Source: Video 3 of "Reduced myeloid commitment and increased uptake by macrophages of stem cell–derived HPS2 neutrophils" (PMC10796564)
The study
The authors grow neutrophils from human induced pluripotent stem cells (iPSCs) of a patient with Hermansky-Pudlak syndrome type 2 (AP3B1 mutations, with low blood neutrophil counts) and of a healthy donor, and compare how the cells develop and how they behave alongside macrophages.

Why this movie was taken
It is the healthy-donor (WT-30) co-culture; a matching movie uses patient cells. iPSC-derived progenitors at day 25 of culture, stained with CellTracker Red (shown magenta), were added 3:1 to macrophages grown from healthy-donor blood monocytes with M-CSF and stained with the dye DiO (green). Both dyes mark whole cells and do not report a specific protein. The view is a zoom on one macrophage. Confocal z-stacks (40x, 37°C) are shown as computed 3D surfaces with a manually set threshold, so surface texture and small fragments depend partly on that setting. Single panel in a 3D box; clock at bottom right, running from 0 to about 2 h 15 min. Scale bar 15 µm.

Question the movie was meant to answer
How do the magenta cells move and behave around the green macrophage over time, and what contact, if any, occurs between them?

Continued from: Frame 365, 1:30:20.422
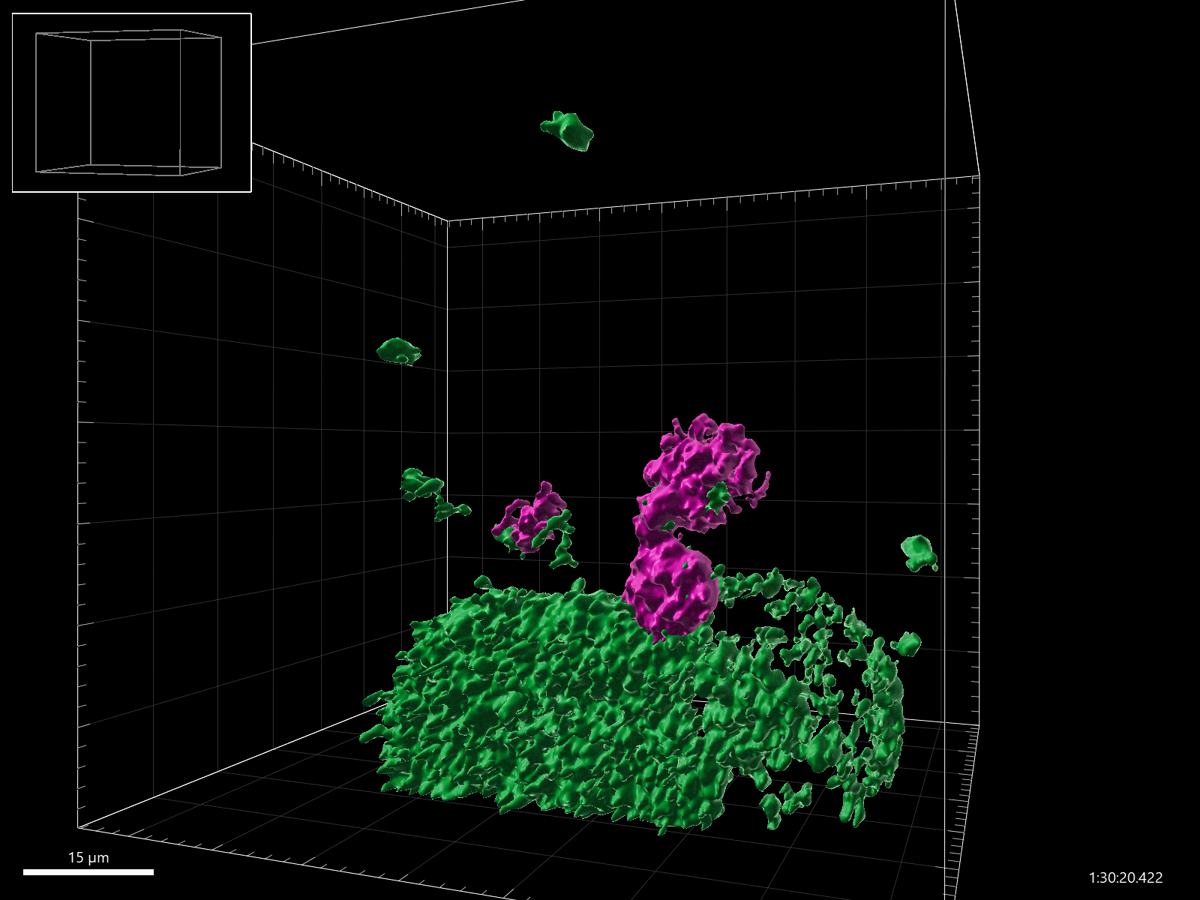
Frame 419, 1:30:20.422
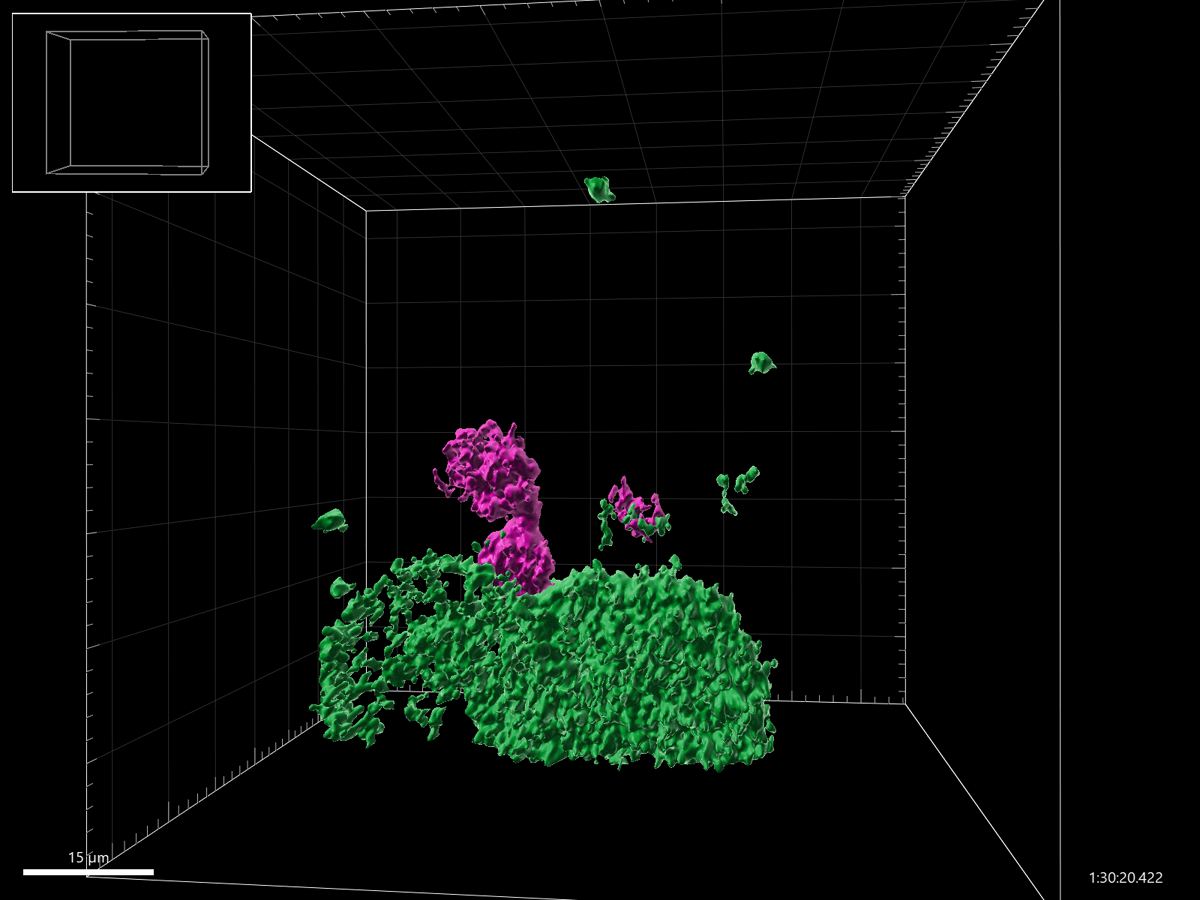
The co-culture is still paused at 1:30 while the viewpoint turns through end-on to the opposite face, so the cells have not changed, but the side of the docked progenitor that was hidden can now be checked. Seen end-on, the progenitor lies within the macrophage's depth range and its base meets the macrophage without a resolved gap, which further supports true contact. From behind, only the upper part of its body stands clear; the lowest several micrometres are hidden by the macrophage's rim and the DiO mesh of the perforated lobe, whereas the other face showed the whole cell bare. No arms rise around it. The progenitor therefore probably leans over the rim and rests against one face of the macrophage, which makes a deep cup unlikely, although a very shallow or weakly stained cup could fall below the threshold.

The neck to the upper body stays continuous from this side too, so the two parts are probably physically joined. The ragged CellTracker fragment and its DiO strand stand clear of the macrophage, so they show no current contact.

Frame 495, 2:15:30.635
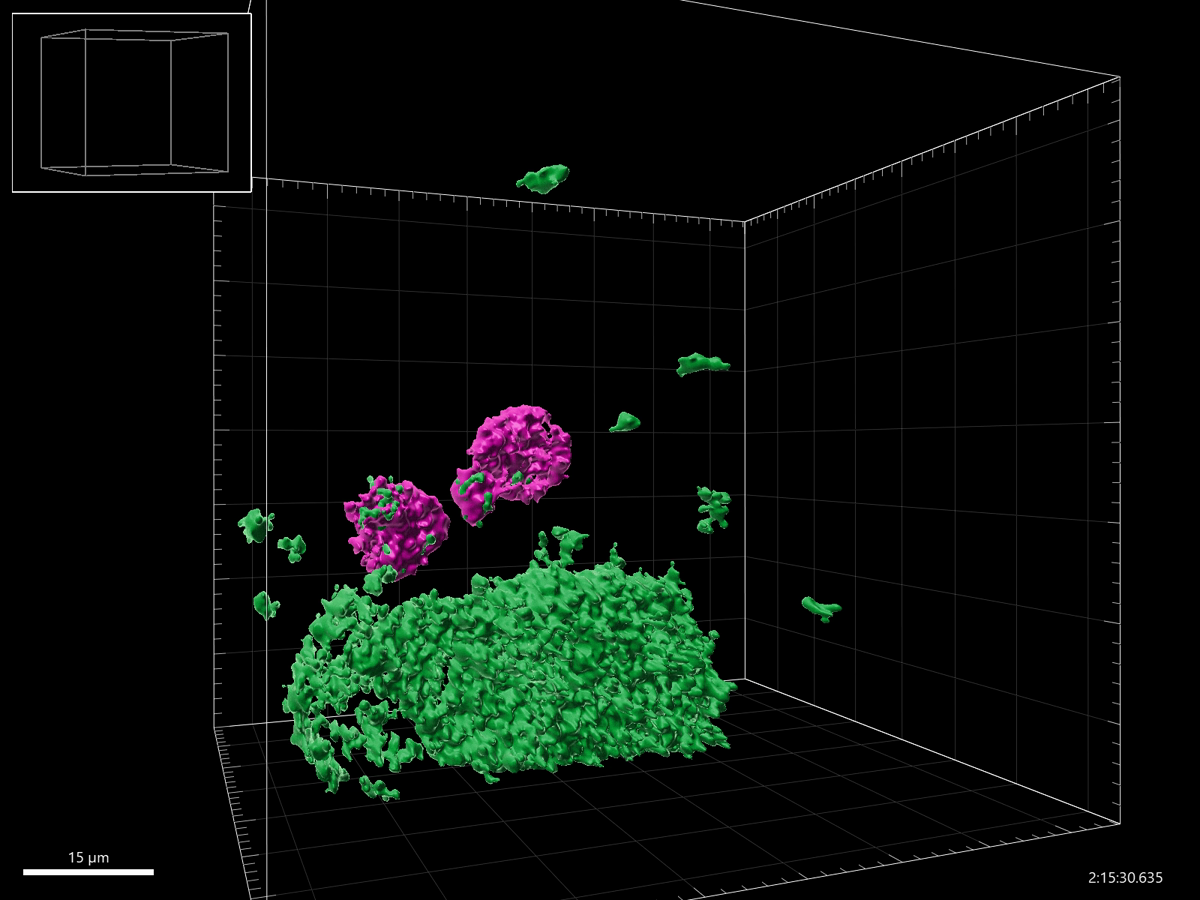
The healthy progenitor was not committed to uptake: for 45 minutes it stays at the macrophage's border and shifts along it, still uneaten. It remains in the notch until about 1:36, lifts several micrometres off the dense body at about 1:41, lies some 10 µm along that body by 1:46, returns to the notch at about 1:54-2:00, then moves over the perforated lobe from about 2:08. Contact looks close at some moments and open at others, so "docked" was too strong; repeated, weak adhesion or probing fits better. The macrophage body barely moves and raises no cup.

The partners pivot around their neck, which breaks for a moment at 1:47 and again at 1:57 and re-forms each time. At about 2:14 they part by about 2 µm and have not rejoined by 2:15. The neck leaves with the upper cell as a DiO-tipped tail, perhaps a uropod. A link that breaks and re-forms favours two adhering cells over incomplete division.

The ragged mixed-dye fragment passes beneath the lower progenitor at about 1:40-1:44, hovers over the lobe, then reaches the pair's neck by about 2:08. It is no longer separate by 2:11, just as DiO patches appear there, so the cells have probably picked it up, though overlap is possible. Another progenitor enters beside the lobe at about 1:41, passes the pair and is gone by 1:53.

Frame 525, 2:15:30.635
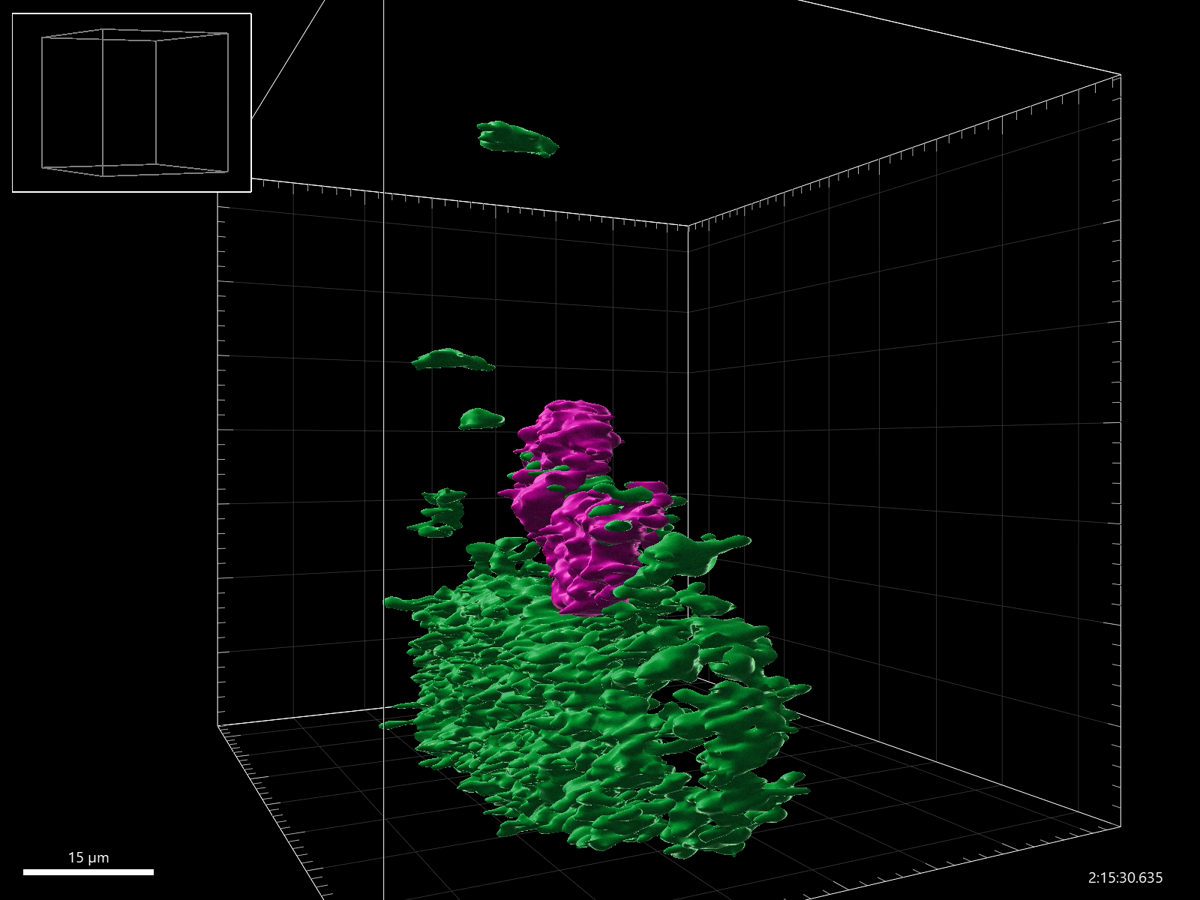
The co-culture is paused at 2:15 while the viewpoint turns, so no progenitor has moved or been taken up, but the turn tests the final contact. Seen end-on, the lower progenitor lies within the macrophage's depth range, with its base at or just above the border beside a small DiO knob. A narrow touch or weak adhesion is therefore plausible. The large DiO pieces crossing this cell end-on stood clear of it face-on, so they are not a cup, and its sides remain largely exposed.

The smaller DiO patches stay with the progenitor's upper part as the angle changes. This strengthens the idea that it carries DiO material, perhaps from the mixed-dye fragment, though surface attachment and internalisation cannot be separated. Their position, mostly away from the macrophage, argues against a forming cup.

The two progenitors now overlap, but they were visibly apart before the turn, so they have not rejoined.

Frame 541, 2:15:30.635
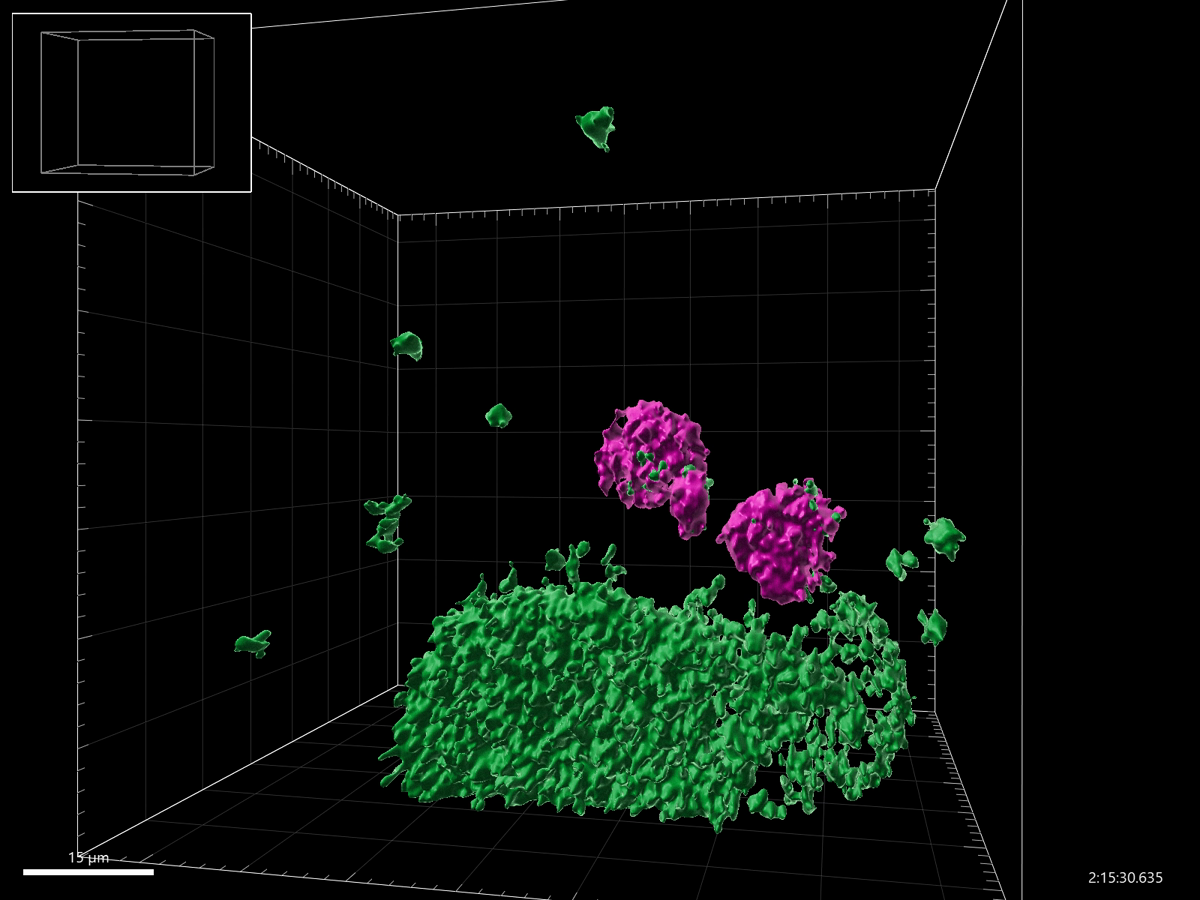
The co-culture is still paused at 2:15 while the viewpoint turns toward face-on, so no cell has moved or let go, but the final contact now looks slighter. The lower progenitor's base, which met the macrophage border in the end-on view, stands roughly 2-4 µm above most of it, so that meeting was largely overlap in depth. A small DiO knob still lies against its lower edge and a short macrophage spike rises nearby. A fine touch by thin, probably actin-supported processes therefore remains possible, while a broad adhesion or phagocytic cup looks unlikely.

The progenitors are again clearly apart, and the short tail stays with the upper cell, supporting two separate cells. That upper cell also carries DiO specks on its body and tail although it lies well off the macrophage. The mixed-dye fragment was last seen at the neck between the two cells, so it could have left material on both; earlier membrane transfer, dye carry-over or signal overlap could also mark them.

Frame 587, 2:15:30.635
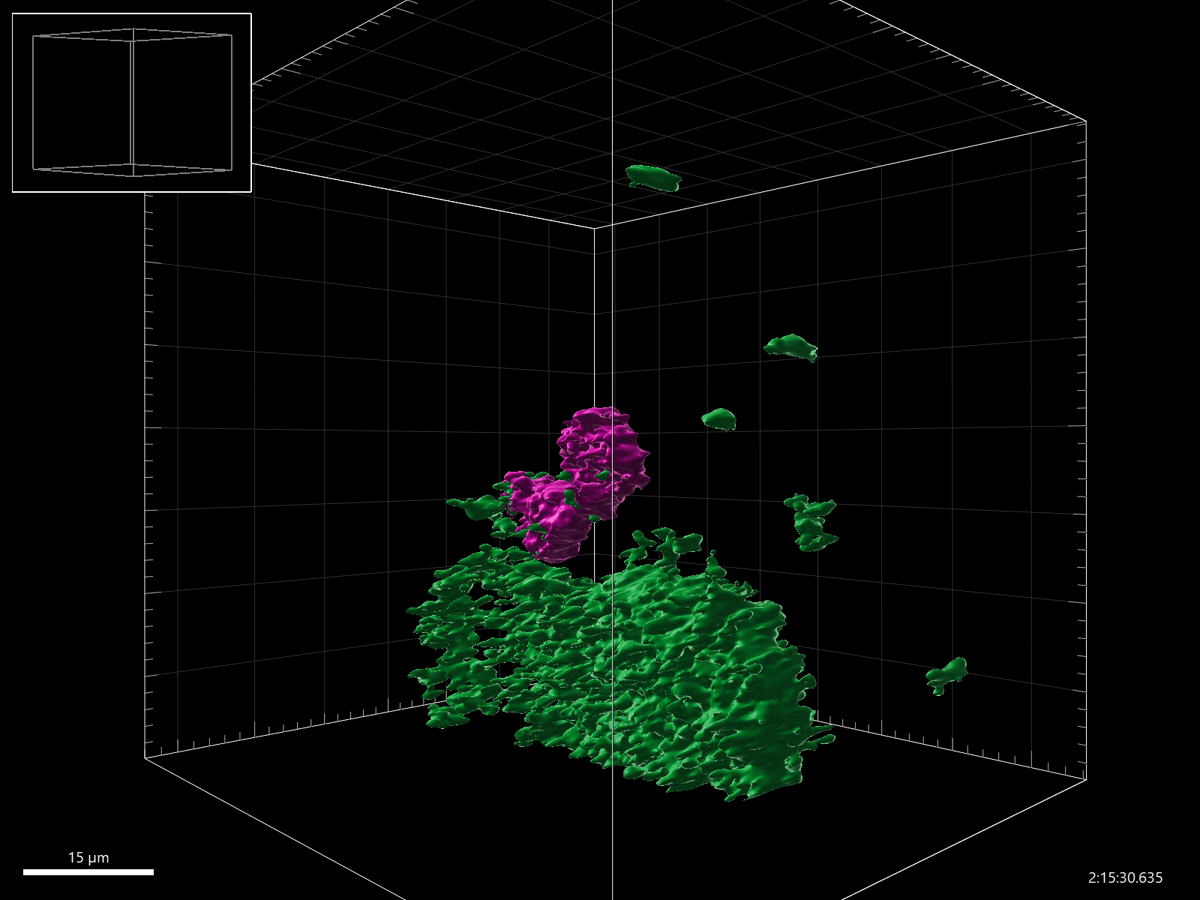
The co-culture is still paused at 2:15 while the viewpoint turns through end-on to the opposite side, so no cell has moved, but the side of the lower progenitor hidden face-on can now be checked. No DiO cup or macrophage arm wraps this side either: most of the cell is bare, and its base sits just at the border near the perforated lobe. Since a slim gap showed face-on, a fine touch remains possible, but by the end of the movie this healthy progenitor is a close neighbour of the macrophage, not a captured meal.

The upper cell's DiO specks lie mainly on its face-on side and near its tail, and few appear from behind. This patchy placement suits membrane or dye stuck to its surface better than deep uptake, though signal overlap could mimic it. The tail seems to bridge the two progenitors at oblique angles, but a narrow gap face-on makes this mostly overlap; only a tether too thin for the threshold could still link them. The lobe looks perforated from this side too, which still fits patchy dye.

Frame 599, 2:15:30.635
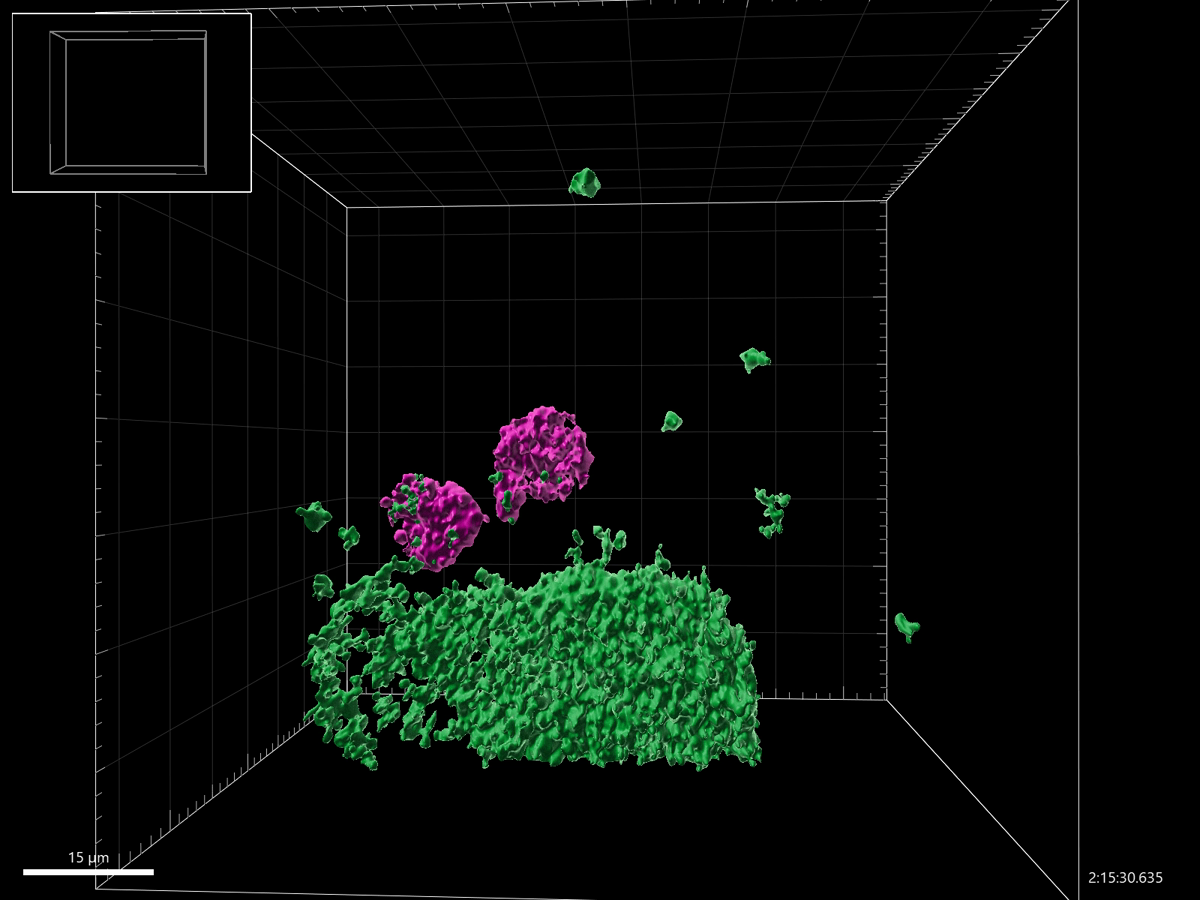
The co-culture is still paused at 2:15 while the viewpoint returns to face-on, so no progenitor has moved or let go. The lower progenitor ends up rounded and mostly exposed, with a gap of about 2-3 µm beneath most of its base. Only a small DiO knob at its lower edge could be a touch, so fine probing or weak adhesion fits better than engulfment. Its DiO patches stay on it throughout the turn, mostly away from the macrophage, which again argues against a forming cup.

A small nub on this cell faces the upper cell's DiO-specked tail across only about a micrometre, so a tether too thin for the threshold could persist.

Overall, these healthy progenitors crawl past or linger beside this macrophage, with no resolved uptake in over two hours. Probably they lack strong "eat-me" signals, but neither dye tests this, and one macrophage cannot represent the whole culture.

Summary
Macrophages probe neighbouring cells with actin-driven processes and engulf those that display "eat-me" signals, whereas healthy neutrophil-lineage cells can touch and leave. Here a DiO-stained macrophage stays almost in place while CellTracker-stained healthy progenitors move around it. At 0:00 about six progenitors lie near the macrophage without resolved contact. Four leave the zoomed volume within about 20 minutes and others cross it; two adjoining progenitors remain and probably stay together almost to the end. The pair reaches the macrophage's border by about 0:15 and lies within a micrometre of it, or overlaps it, until about 0:27. It backs off about 5 µm at 0:49, returns by 0:50 and hovers there. The lower cell settles into the notch between dense body and perforated lobe at about 1:24 and shows no gap at any angle at 1:30. It then shifts along the border and lies over the lobe by 2:15, apart from its partner and 2-3 µm above most of the macrophage. Meanwhile the macrophage spreads between about 0:09 and 0:18: its tapered end becomes the lasting perforated lobe, and its thick projection swells into a second lobe that is gone by about 0:30. No cup or uptake is resolved.

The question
The healthy progenitors crawl past the macrophage or linger beside it. Contact is probably weak, repeated and reversible, and no progenitor is seen engulfed. The strongest contact is from about 1:24 to 1:36, when the lower progenitor leans against the macrophage yet stays mostly exposed. The 0:45 and 2:15 views show slim gaps face-on, leaving at most a fine touch. In the matching patient-cell movie, rendered in a similar way, a progenitor at the border sinks beneath the macrophage's surface and appears inside it by about 1:30, so a capture like that should have been recognisable here. The movie answers the question partly: movement and the absence of resolved uptake near this macrophage are fairly clear, but thresholded surfaces cannot prove membrane contact. Cells that left the volume have unknown fates, and one macrophage of each kind cannot establish how healthy and patient cells differ in general.

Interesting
First, two CellTracker bodies stay together for most of the movie. Their neck breaks and re-forms at 1:47 and 1:57 before they part at about 2:14, leaving a DiO-specked tail on the upper one. They could be adhering cells, one with a uropod, or daughters finishing division. I favour adhesion, with moderate confidence, because the link re-forms; the widefield healthy-cell movie also shows two progenitors joined by a long thin thread. Tracking with membrane and DNA labels would decide.

Second, several progenitors carry DiO patches, some facing away from the macrophage, and patches appear on the lower progenitor as a mixed-dye fragment reaches the pair's neck and stops being separate. They may have taken membrane from macrophages or picked up debris, but dye carry-over or signal overlap is possible, so confidence is low. A genetically encoded macrophage membrane marker, with unstained-macrophage controls, would test this.

Third, the macrophage grows two perforated lobes within about 15 minutes; one retracts by about 0:30 and the other persists to 2:15. Because both grow out of the body, ruffling or spreading fits better than a second macrophage, though a vacuolated region is possible. Patchy dye at the threshold seems likeliest for the holes, with moderate confidence. Raw slices, an actin reporter and a nuclear stain would distinguish these.

